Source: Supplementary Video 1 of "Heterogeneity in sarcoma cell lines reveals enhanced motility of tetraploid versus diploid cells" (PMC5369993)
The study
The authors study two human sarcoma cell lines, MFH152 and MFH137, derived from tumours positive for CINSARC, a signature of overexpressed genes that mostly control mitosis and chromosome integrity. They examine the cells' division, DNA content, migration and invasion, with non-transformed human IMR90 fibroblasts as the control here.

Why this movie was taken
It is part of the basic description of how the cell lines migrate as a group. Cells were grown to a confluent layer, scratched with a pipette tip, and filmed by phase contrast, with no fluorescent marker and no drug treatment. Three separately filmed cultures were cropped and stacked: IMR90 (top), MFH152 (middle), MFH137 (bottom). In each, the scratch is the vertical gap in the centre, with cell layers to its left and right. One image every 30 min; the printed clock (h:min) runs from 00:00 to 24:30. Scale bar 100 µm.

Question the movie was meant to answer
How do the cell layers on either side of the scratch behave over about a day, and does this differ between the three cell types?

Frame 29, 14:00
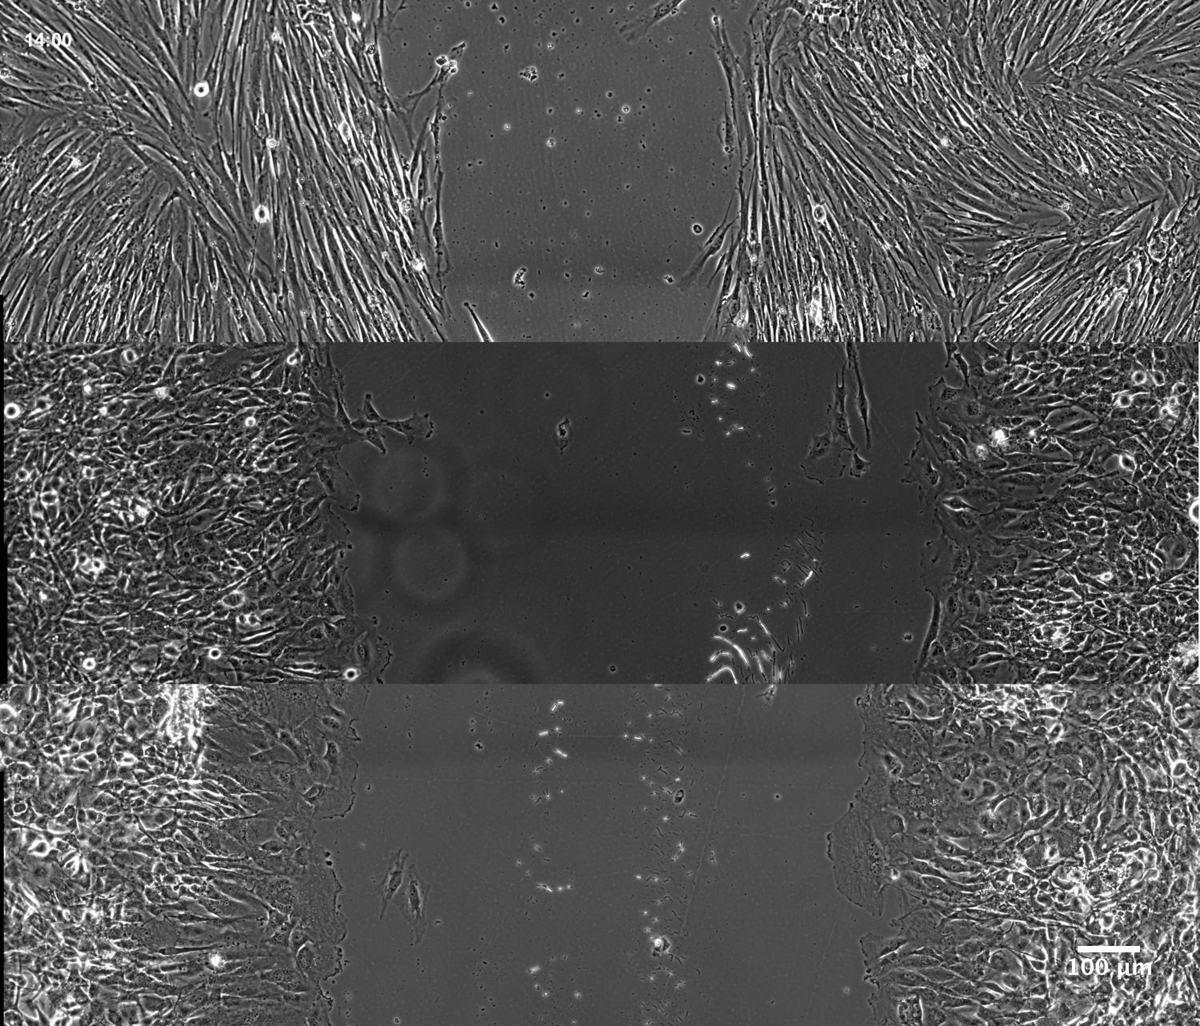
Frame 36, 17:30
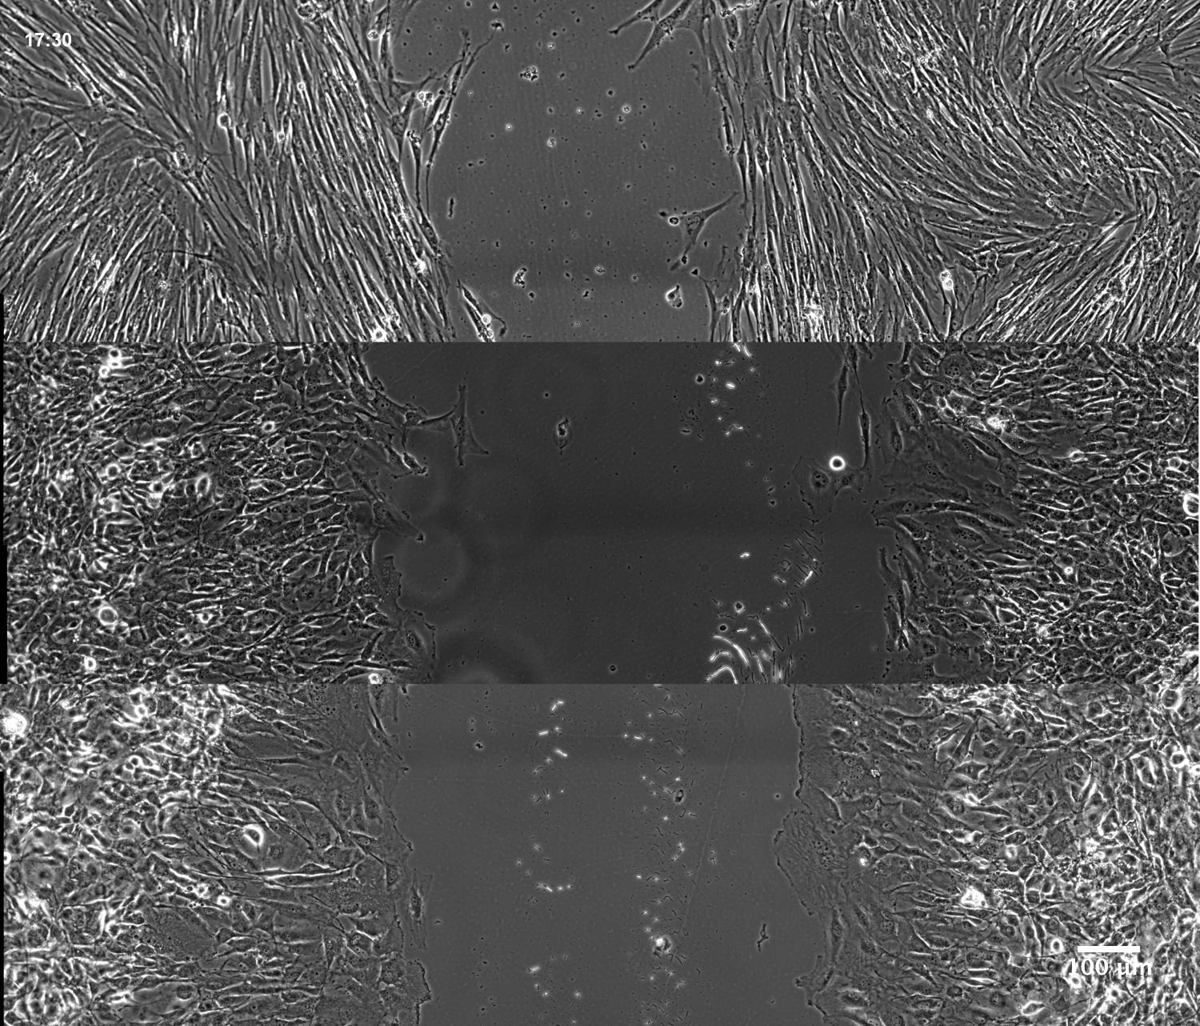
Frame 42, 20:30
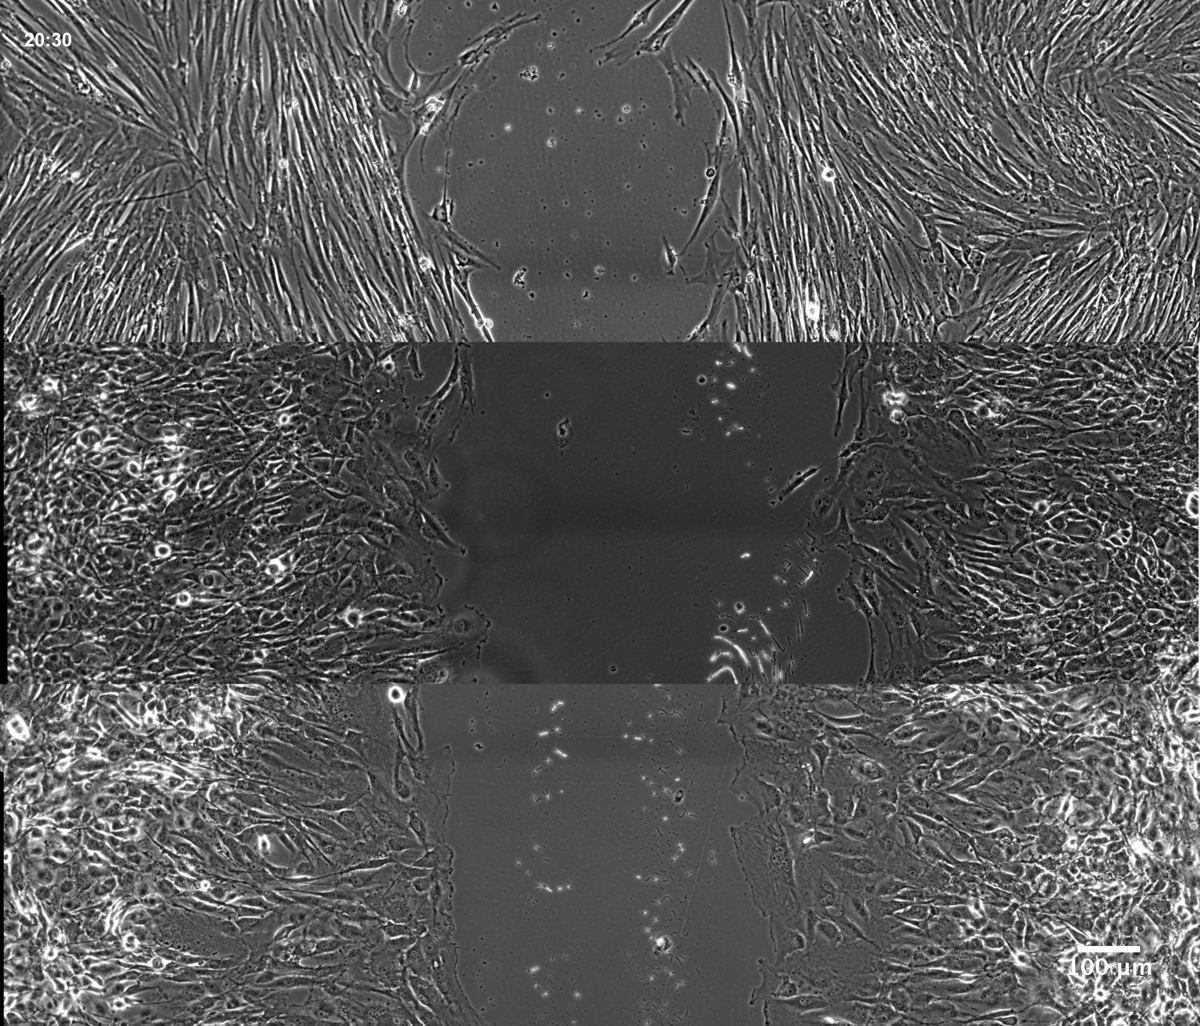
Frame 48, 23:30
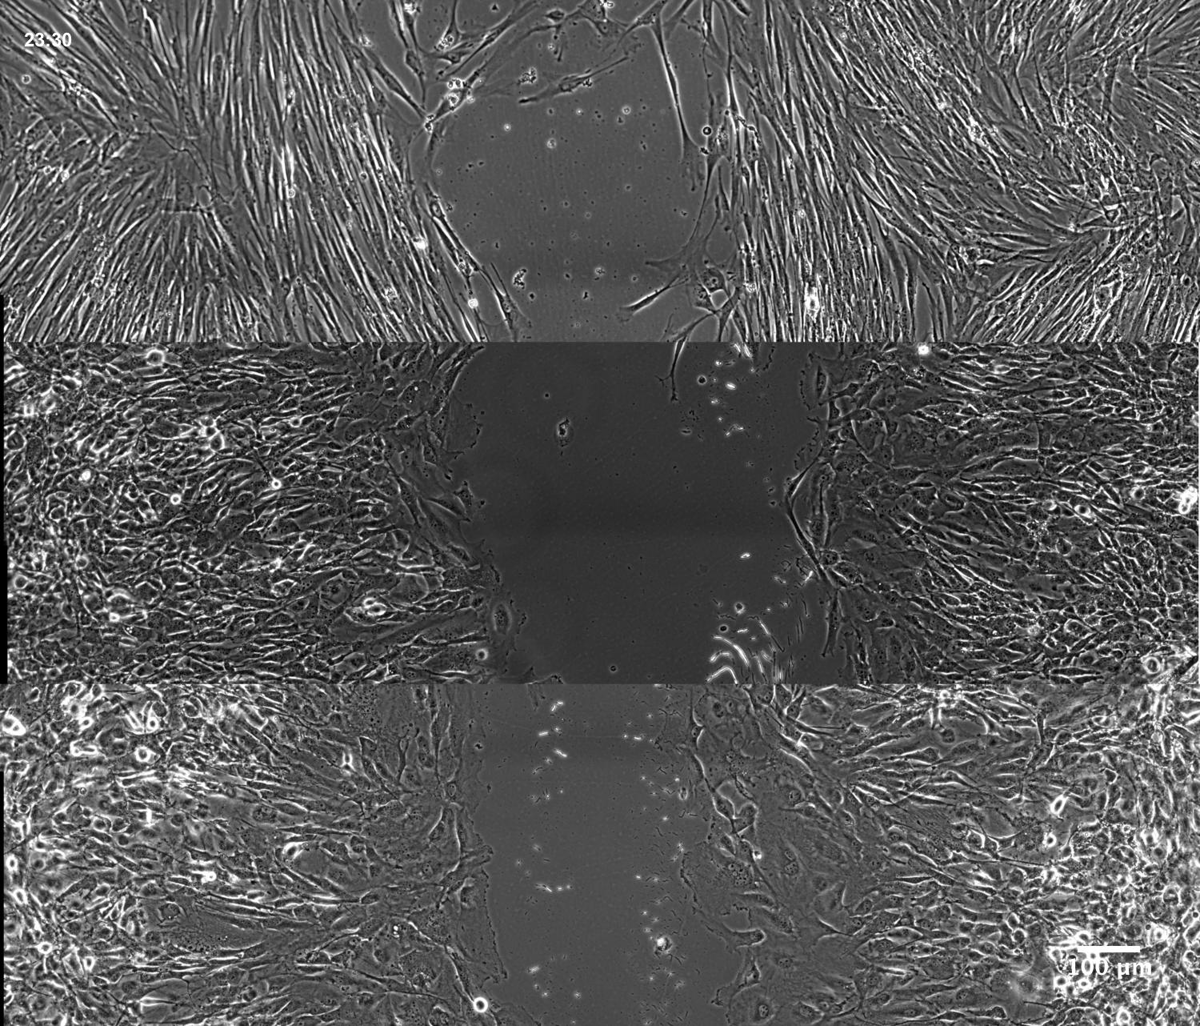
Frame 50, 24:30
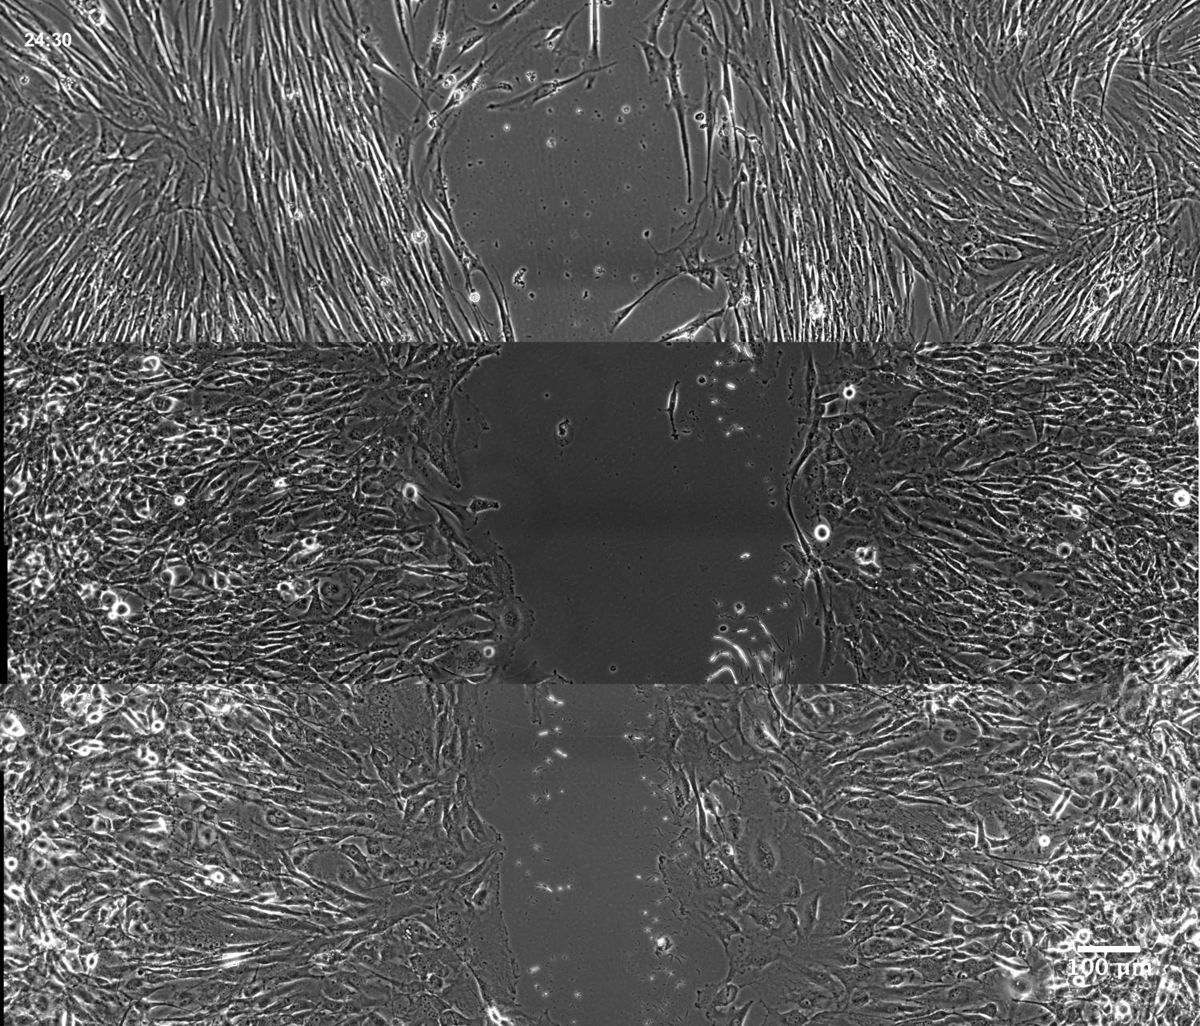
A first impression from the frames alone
A large MFH137 cell rounds, becomes a doublet, and a refractile body appears to remain at that site for hours. Frames: a lens-shaped bright cell at 16:00-16:30 is large and rounded by 17:30 and a compact doublet at 18:00-18:30. One or two refractile bodies are then seen at nearly the same slowly drifting site through about 23:30, beside a clear oval area. Knowledge: daughters usually re-spread within about an hour, as several MFH152 cells here do. Inference: the daughters may fail to re-spread, re-round, die, or lie on or inside a large flat cell (cell-in-cell). Identity is not continuous in the sampled frames, so successive neighbours could also have rounded there.

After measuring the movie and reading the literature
One sarcoma daughter cell re-spreads six hours late
In one division followed inside a moving sarcoma cell sheet, one of the two apparent daughters seemed to flatten within about an hour while the other stayed compact and bright beside a large flat cell for about five and a half hours and then seemed to flatten too.

What is missing comes first: this is 1 division in 1 movie. No nuclear, membrane or death marker and no z-stack exists, and a crowding-matched division rate in the same sheet could not be obtained. Sisterhood and cause are therefore inferred.

In the left MFH137 sheet, behind the lamellar front, a thick branched cell retracts at 17:00, is one large rounded cell at 17:30 and a doublet at 18:00. The upper body loses its halo and seems to flatten within about 1-1.5 h, after which it cannot be told from neighbours. The lower body is present in 12 of 12 frames from 18:00 to 23:30, drifting about 60 µm in steps of 7 px or less, with no stage drift to explain it. It elongates at 20:00 and becomes compact again, so it does not simply stay round. At 24:00-24:30 its halo fades (bright area 263 to 131 to 60 px) and a flat-looking cell lies there. The movie ends two frames into this.

So the observation holds: a bright body remains for about 5.5 h. Of the proposed meanings, death is unlikely because the body flattens. Cell-in-cell is not shown: no vacuole or crescent host nucleus is seen, and the clear oval is probably thin cytoplasm of a flat neighbour, but phase contrast cannot exclude partial internalisation. What survives is delayed re-spreading, perhaps with re-rounding.

How unusual is it? A wound-edge MFH152 pair spreads in 30-60 min, and three MFH137 pairs in Video 5 in about 50-70 min, but all had freer substrate. In one crop of the right MFH137 sheet, four rounded bodies lasted about 0.5 to 3.5 h; the longest weakens any claim that the focal delay is exceptional. I found no clear repeat in Videos 4-5, which were sampled only; one candidate is ambiguous.

The paper uses this movie for closure speed. Its mitosis length runs from rounding to start of spreading and reaches 368 min in MFH137, so slow spreading is pooled with mitosis; unequal sisters are not described in what I read. The nearest paper opened reports unequal re-spreading of daughters in Ras-expressing epithelial cells. What is left as new is one long-delayed instance in a sarcoma sheet.

My conclusion is one late, unequal re-spreading of a living daughter (about 65%), cause unknown: a real but minor single case.

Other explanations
1. Different cells successively at one site, or bodies that are not sisters (about 15%): steps of 7 px or less and no visible arrival or departure; but 30 min intervals and the shape change at frames 41-42 leave room.
2. Cell-in-cell or reversible entosis (about 6%): the body abuts a flat cell for hours; no vacuole or crescent host nucleus seen, and it ends flat. Phase contrast without z cannot settle it.
3. Failed abscission or a persistent bridge (about 6%): no bridge seen after frame 38; untested without a membrane marker.
4. Death or extrusion (about 4%): the body flattens at frames 49-50, unlike a nearby bright ball with dark granules that stays refractile over the frames seen.
5. Focus or halo artefact (about 2%): neighbours stay sharp, stage does not drift, and the halo fades from this cell only.
Remaining few per cent: something else. Re-rounding after a partial spreading attempt (41 elongated, 43 compact) is a variant of the main reading, not separated from it.

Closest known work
Nearest: PMC7614879 (opened by passages). Ras-ERK signalling alters post-mitotic re-spreading and frequently makes the two daughters re-spread at different rates. Same: unequal re-spreading of sisters seen by bright-field. Differs: MCF10A epithelial cells, spreading measured around 10 min after anaphase; no hours-long delay in the passages read. Left as new: only one instance, in a sarcoma sheet, with a much longer delay.
PMC5505699 (opened by passages): mitotic entosis, daughters enter an adherent neighbour and most inner cells die. Differs: here the body re-flattens and no engulfment is visible.
PMC10104879 (opened by passages): mitotic cells weaken matrix adhesion and strengthen adhesion to neighbours. A possible mechanism, untested here.
PMC3382600 (abstract only): confinement increases asymmetric division; related setting only.

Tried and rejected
- Automatic brightest-blob track locked onto neighbouring edges; replaced by a guided track. A check returned no output.
- Blob-lifetime census of the MFH152 and MFH137 panels returned mostly debris, image-edge hits and dense-cell texture and was cut before MFH137; no division rate could be obtained.
- Texture-based event lists in Videos 4 and 5 mixed granular cells with mitoses; only visually legible divisions were used.
- A possible Video 4 repeat: a round body joined by a thread to a spread cell persists for hours but becomes a doublet at frames 368-372, which suits prolonged mitosis of another cell. Not counted.
- Death and frank cell-in-cell readings: not favoured, see rivals.

